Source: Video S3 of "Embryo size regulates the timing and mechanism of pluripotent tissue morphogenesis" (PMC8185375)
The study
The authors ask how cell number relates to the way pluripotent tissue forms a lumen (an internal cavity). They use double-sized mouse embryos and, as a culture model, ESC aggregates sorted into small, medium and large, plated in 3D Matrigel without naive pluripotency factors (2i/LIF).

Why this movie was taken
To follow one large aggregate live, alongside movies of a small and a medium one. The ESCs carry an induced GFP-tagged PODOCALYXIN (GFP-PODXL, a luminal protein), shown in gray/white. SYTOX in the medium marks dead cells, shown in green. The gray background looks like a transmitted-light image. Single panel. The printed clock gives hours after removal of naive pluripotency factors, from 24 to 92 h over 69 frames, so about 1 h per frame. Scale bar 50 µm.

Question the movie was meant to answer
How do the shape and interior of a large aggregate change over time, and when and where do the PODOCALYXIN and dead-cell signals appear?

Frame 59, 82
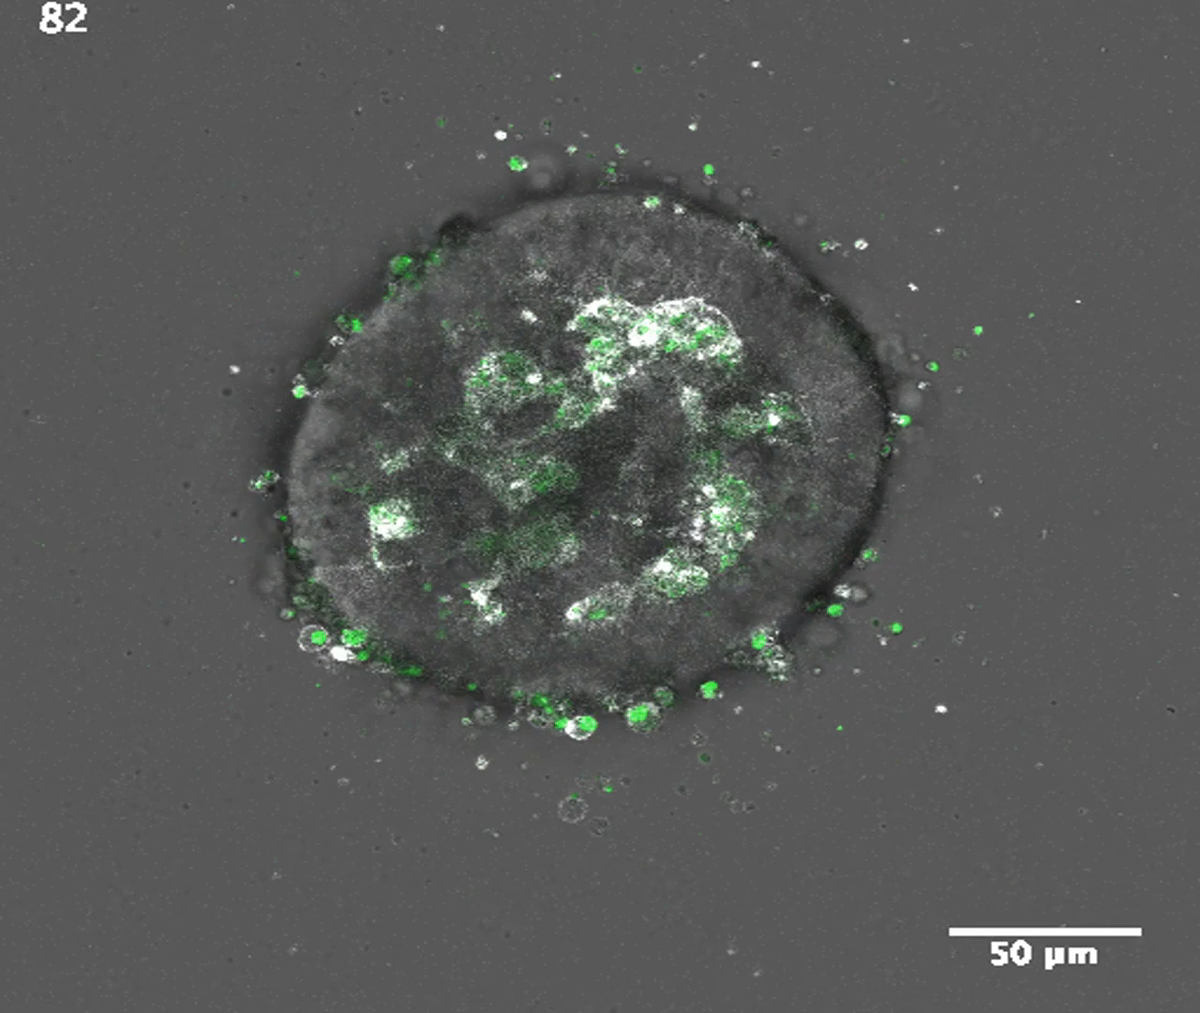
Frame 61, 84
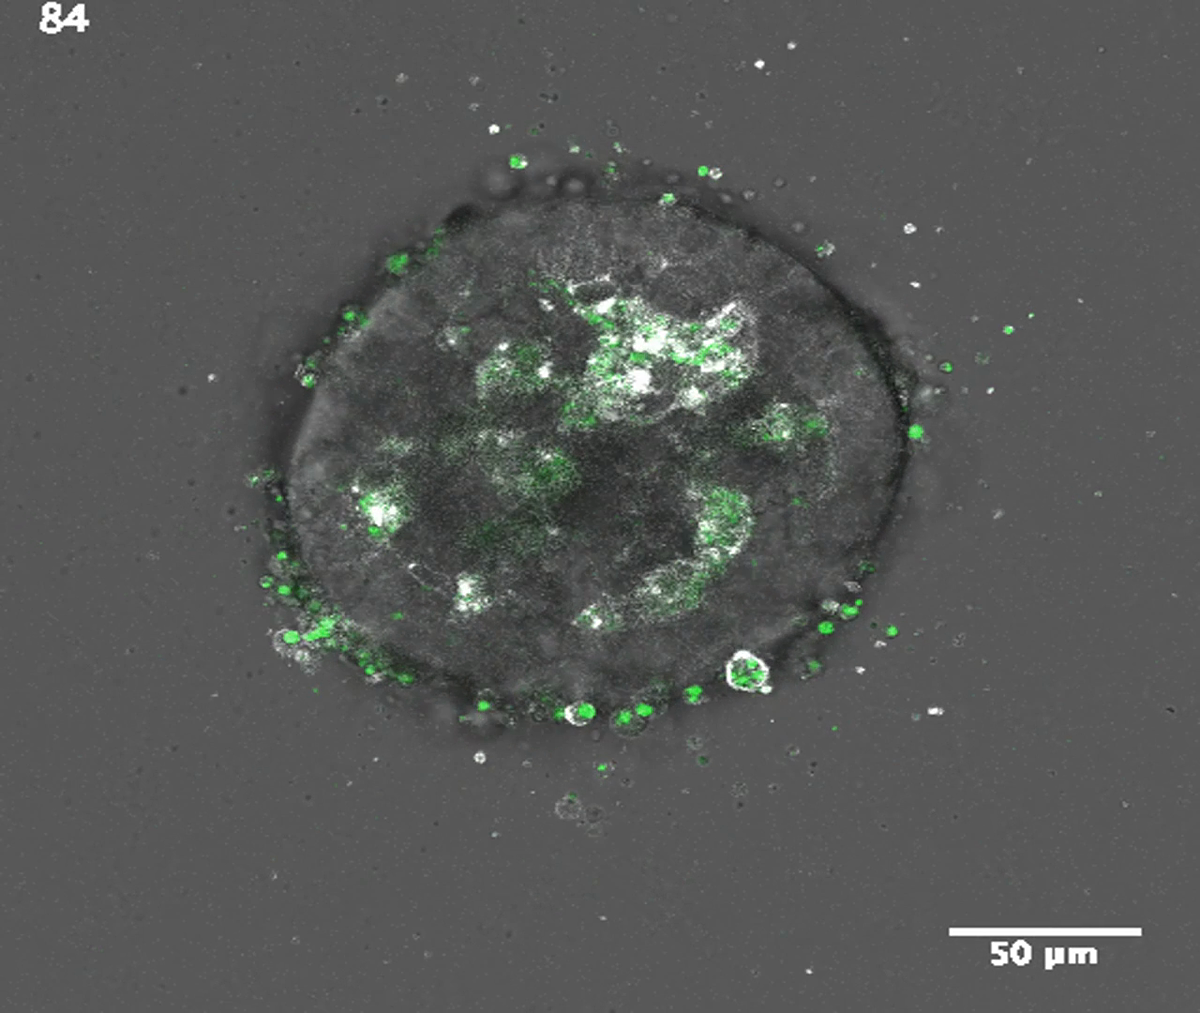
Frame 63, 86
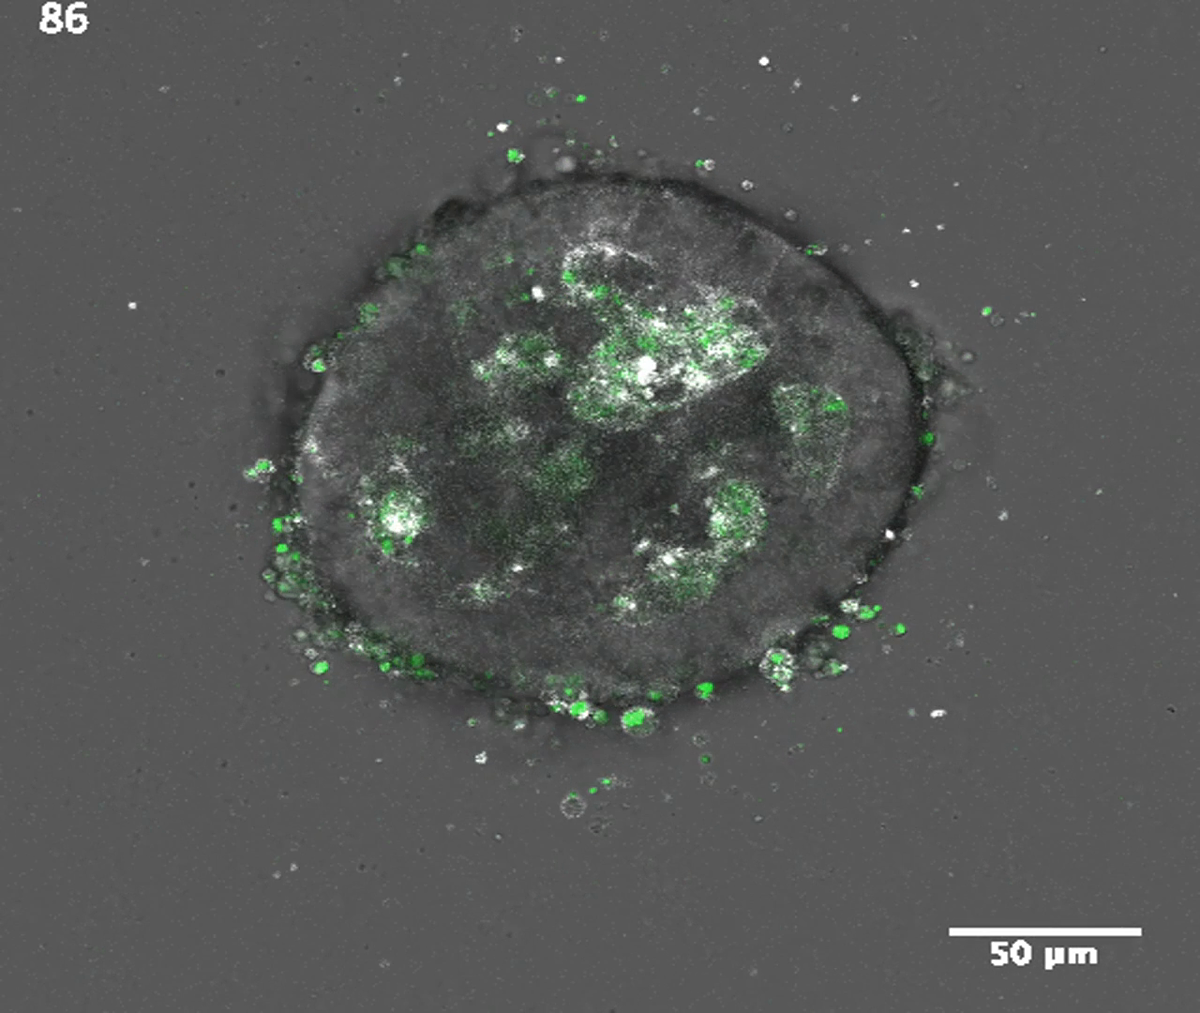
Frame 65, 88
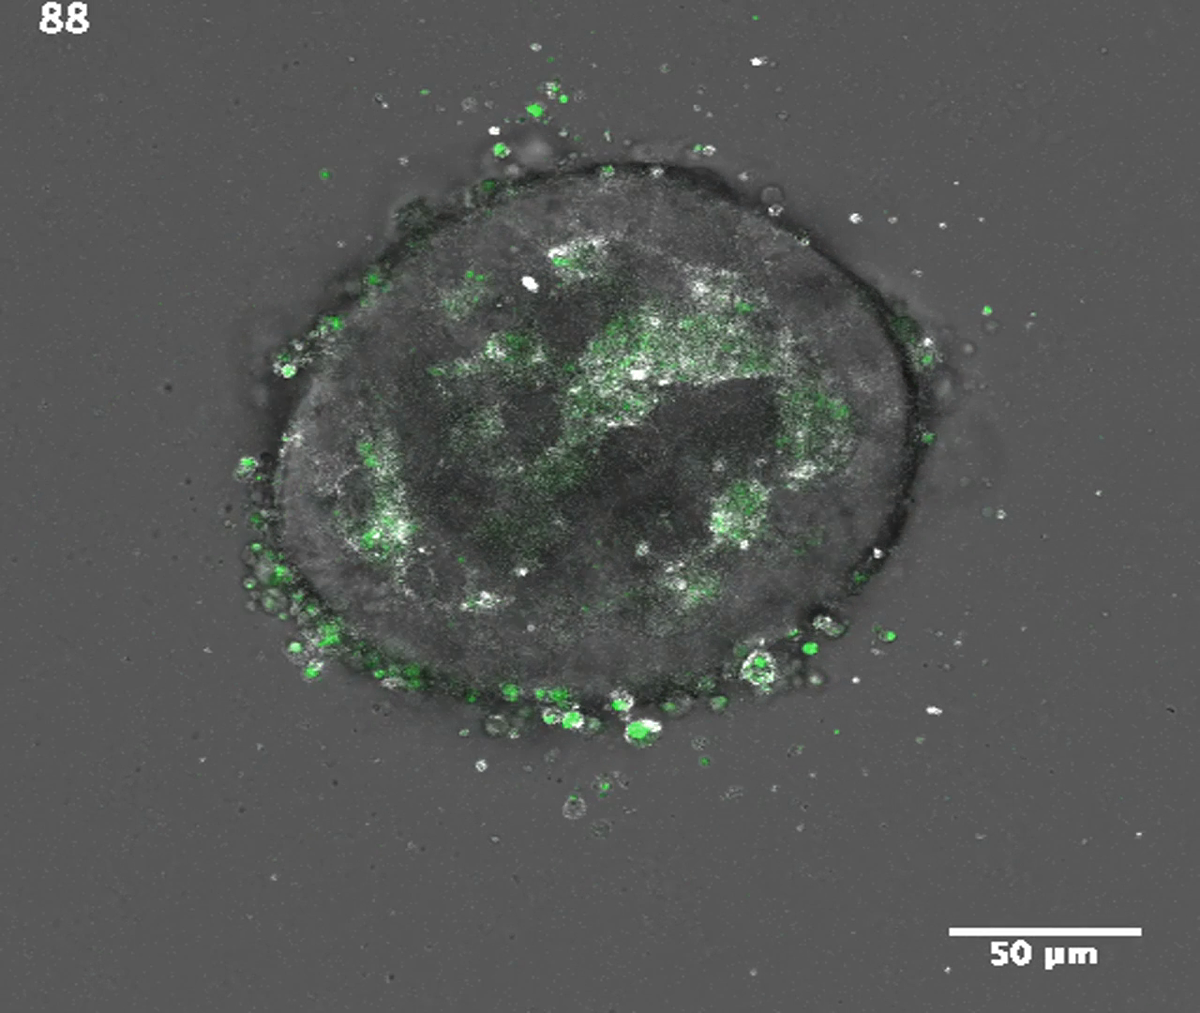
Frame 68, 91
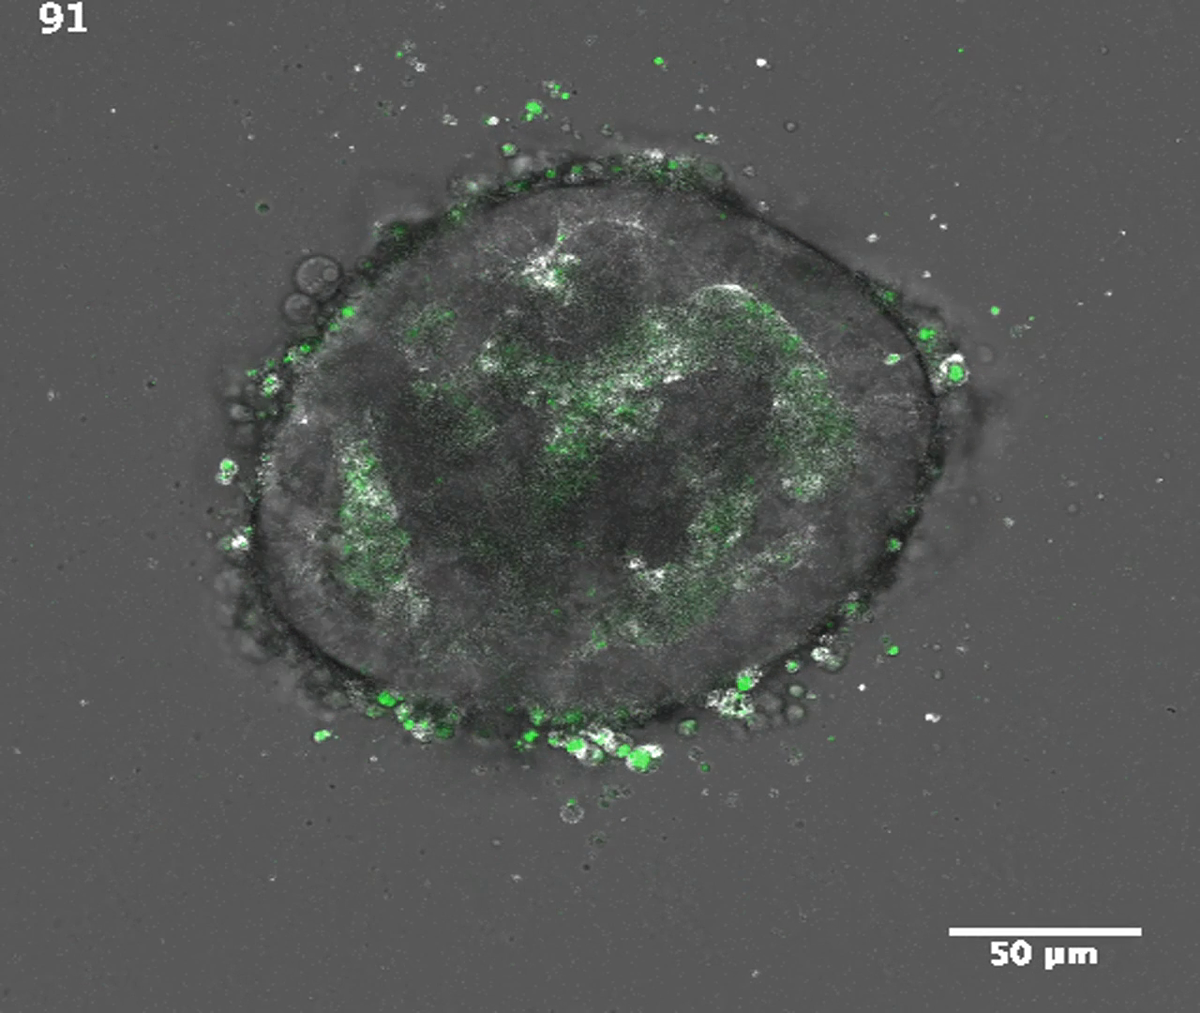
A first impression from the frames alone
Late fast widening coincides with dilution of the compartment contents, possible fluid inflow. Seen: width plateaus near 130 to 135 µm from 51 to 63 h, then rises from about 156 to 181 µm between 82 and 92 h. Over the last hours of this phase, compartments join and their PODXL and SYTOX change from coarse bright clumps to fine, even grain, while outside debris stays bright. Established: epithelia can inflate lumens by ion and water transport. Inference: fluid may be entering the linked compartments and dispersing the dead material, so the movie may end just before visible opening. Proliferation, softer focus and light loss are competing causes.

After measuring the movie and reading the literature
Late spread of lumen contents; fluid inflow unproven
In its last ten hours one large stem-cell ball widens steadily while its bright inner pockets dim, spread and merge, which fits the single cavity the paper already describes; whether fluid, cell growth or decay of dead cells does this cannot be told from one optical section.

The cause cannot be tested here. That would need 3D volumes, division counts and osmotic or pump perturbation, and the movie is one optical section of one large aggregate.

What is seen, in 1 of 1 large aggregates: the ball widens from about 159 µm at 82 h to 174 µm at 92 h, and its inner pockets join, dim and become fine-grained while debris outside stays bright and sharp. The timing is less striking than the first reader claimed. Width rises throughout, 1.2 to 1.6 µm/h, without a break at 82 h. The late volume-proxy doubling time, 24 h, is slower than the early 12.5 h, so proliferation could supply it.

The fine grain is not diagnostic: dimming earlier frames and adding noise reproduces it. The spread is different. Uniform or depth-dependent dimming should reduce the bright share of the section, yet it holds at a fixed threshold and rises from about 0.12 to 0.19 at a relative one. I lack a valid positive control for that measure. Signal is lost mainly deep and in the upper pocket. A plane jump is unlikely, but slow depth drift or flattening is not excluded.

Some measurements favour inflow. The envelope round the pockets grows while the rest of the section does not; treated as a sphere, the shell keeps its volume and the inside gains about 70%. That rests on a few outlying patches, and direct rim depth changes only from 20 to 18 µm with larger swings between. Others speak against it: no kick in growth, falling PODXL integral, and a medium aggregate that widens and dims while its bright share falls (1 of 1). The small-aggregate movie jumps at 88-89 h and is no control.

The paper already reports the event: inner cells die and one cavity opens between 72 and 96 h, outlined at the movie's end in Fig S3H. Fig S4 shows that BCL-2 large aggregates also get bigger by 96 h, although most fail to form one lumen, so widening need not mean opening. Fixed wild-type Large aggregates in Fig S1 do not get bigger. Fluid is not discussed. A 2014 paper suggested pumping may help fill the epiblast lumen; a 2025 study measured near-zero pressure in mouse epiblast cysts.

I judge continued growth plus merging and breakdown of dead material most likely. Fluid inflow stays possible, at about one in five.

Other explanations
1. Fluid inflow enlarging and diluting the pockets, about 20%. For: spreading beyond dimming, envelope growth at constant shell volume, roughly held SYTOX integral. Against: no kick in width at 82 h, little clear rim thinning, PODXL integral down 30%, medium aggregate widens and dims without its bright share rising (1 of 1), near-zero lumen pressure in mouse epiblast cysts, which does not exclude low-pressure inflow.
2. Light loss in thicker tissue, as sole cause under 10%, as contributor likely. For: deep-only loss, interior base 84 to 75 over 78-92 h. Against: both dimming models fail on spread; loss differs by sector.
3. Plane jump or focus loss, about 5% as sole cause. Against: frame-to-frame correlation 0.71-0.82 over 82-92 h; debris stays sharp. Slow drift in depth is not excluded.
4. Settling or flattening widening one section without volume, possible contributor; not testable in one plane.

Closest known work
Nearest: PMC8185375 (source, opened): same late merging into one debris-filled lumen. Left as new: only the timing numbers and the spread-beyond-dimming measure, in one aggregate.
PMC12238380 (opened): mouse epiblast cysts from 1-16 cells; lumens fuse by cell motion, constant lumen index before fusion, pressure near 0 Pa. Differs: far smaller starting aggregates.
PMC3991392 (opened): epiblast and ESC hollowing; its legend already suggests exocytosis and pumping 'could enhance fluid filling'. The fluid idea is therefore in print as a suggestion.
PMC8445475, PMC6912163 (abstracts only): fluid-driven cavity growth in early embryos; different tissue.

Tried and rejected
Halo-based outline overstated width; replaced. One early script returned nothing. My first reading, that the finer grain was mostly weak signal, was narrowed after the noise and depth-dimming models failed to keep the bright area. I also dropped the constant pocket share (0.286 to 0.297) as evidence against inflation, because a fixed threshold loses area as signal dims. Blur alone rejected: predicts fine noise 0.02-0.11. A crude simulated-spread control in a check smoothed the pixel noise away and did not raise the bright share, so it is not a valid positive control; the spread test rests on the dimming models alone. Medium lumen outlines break up in the last frames.

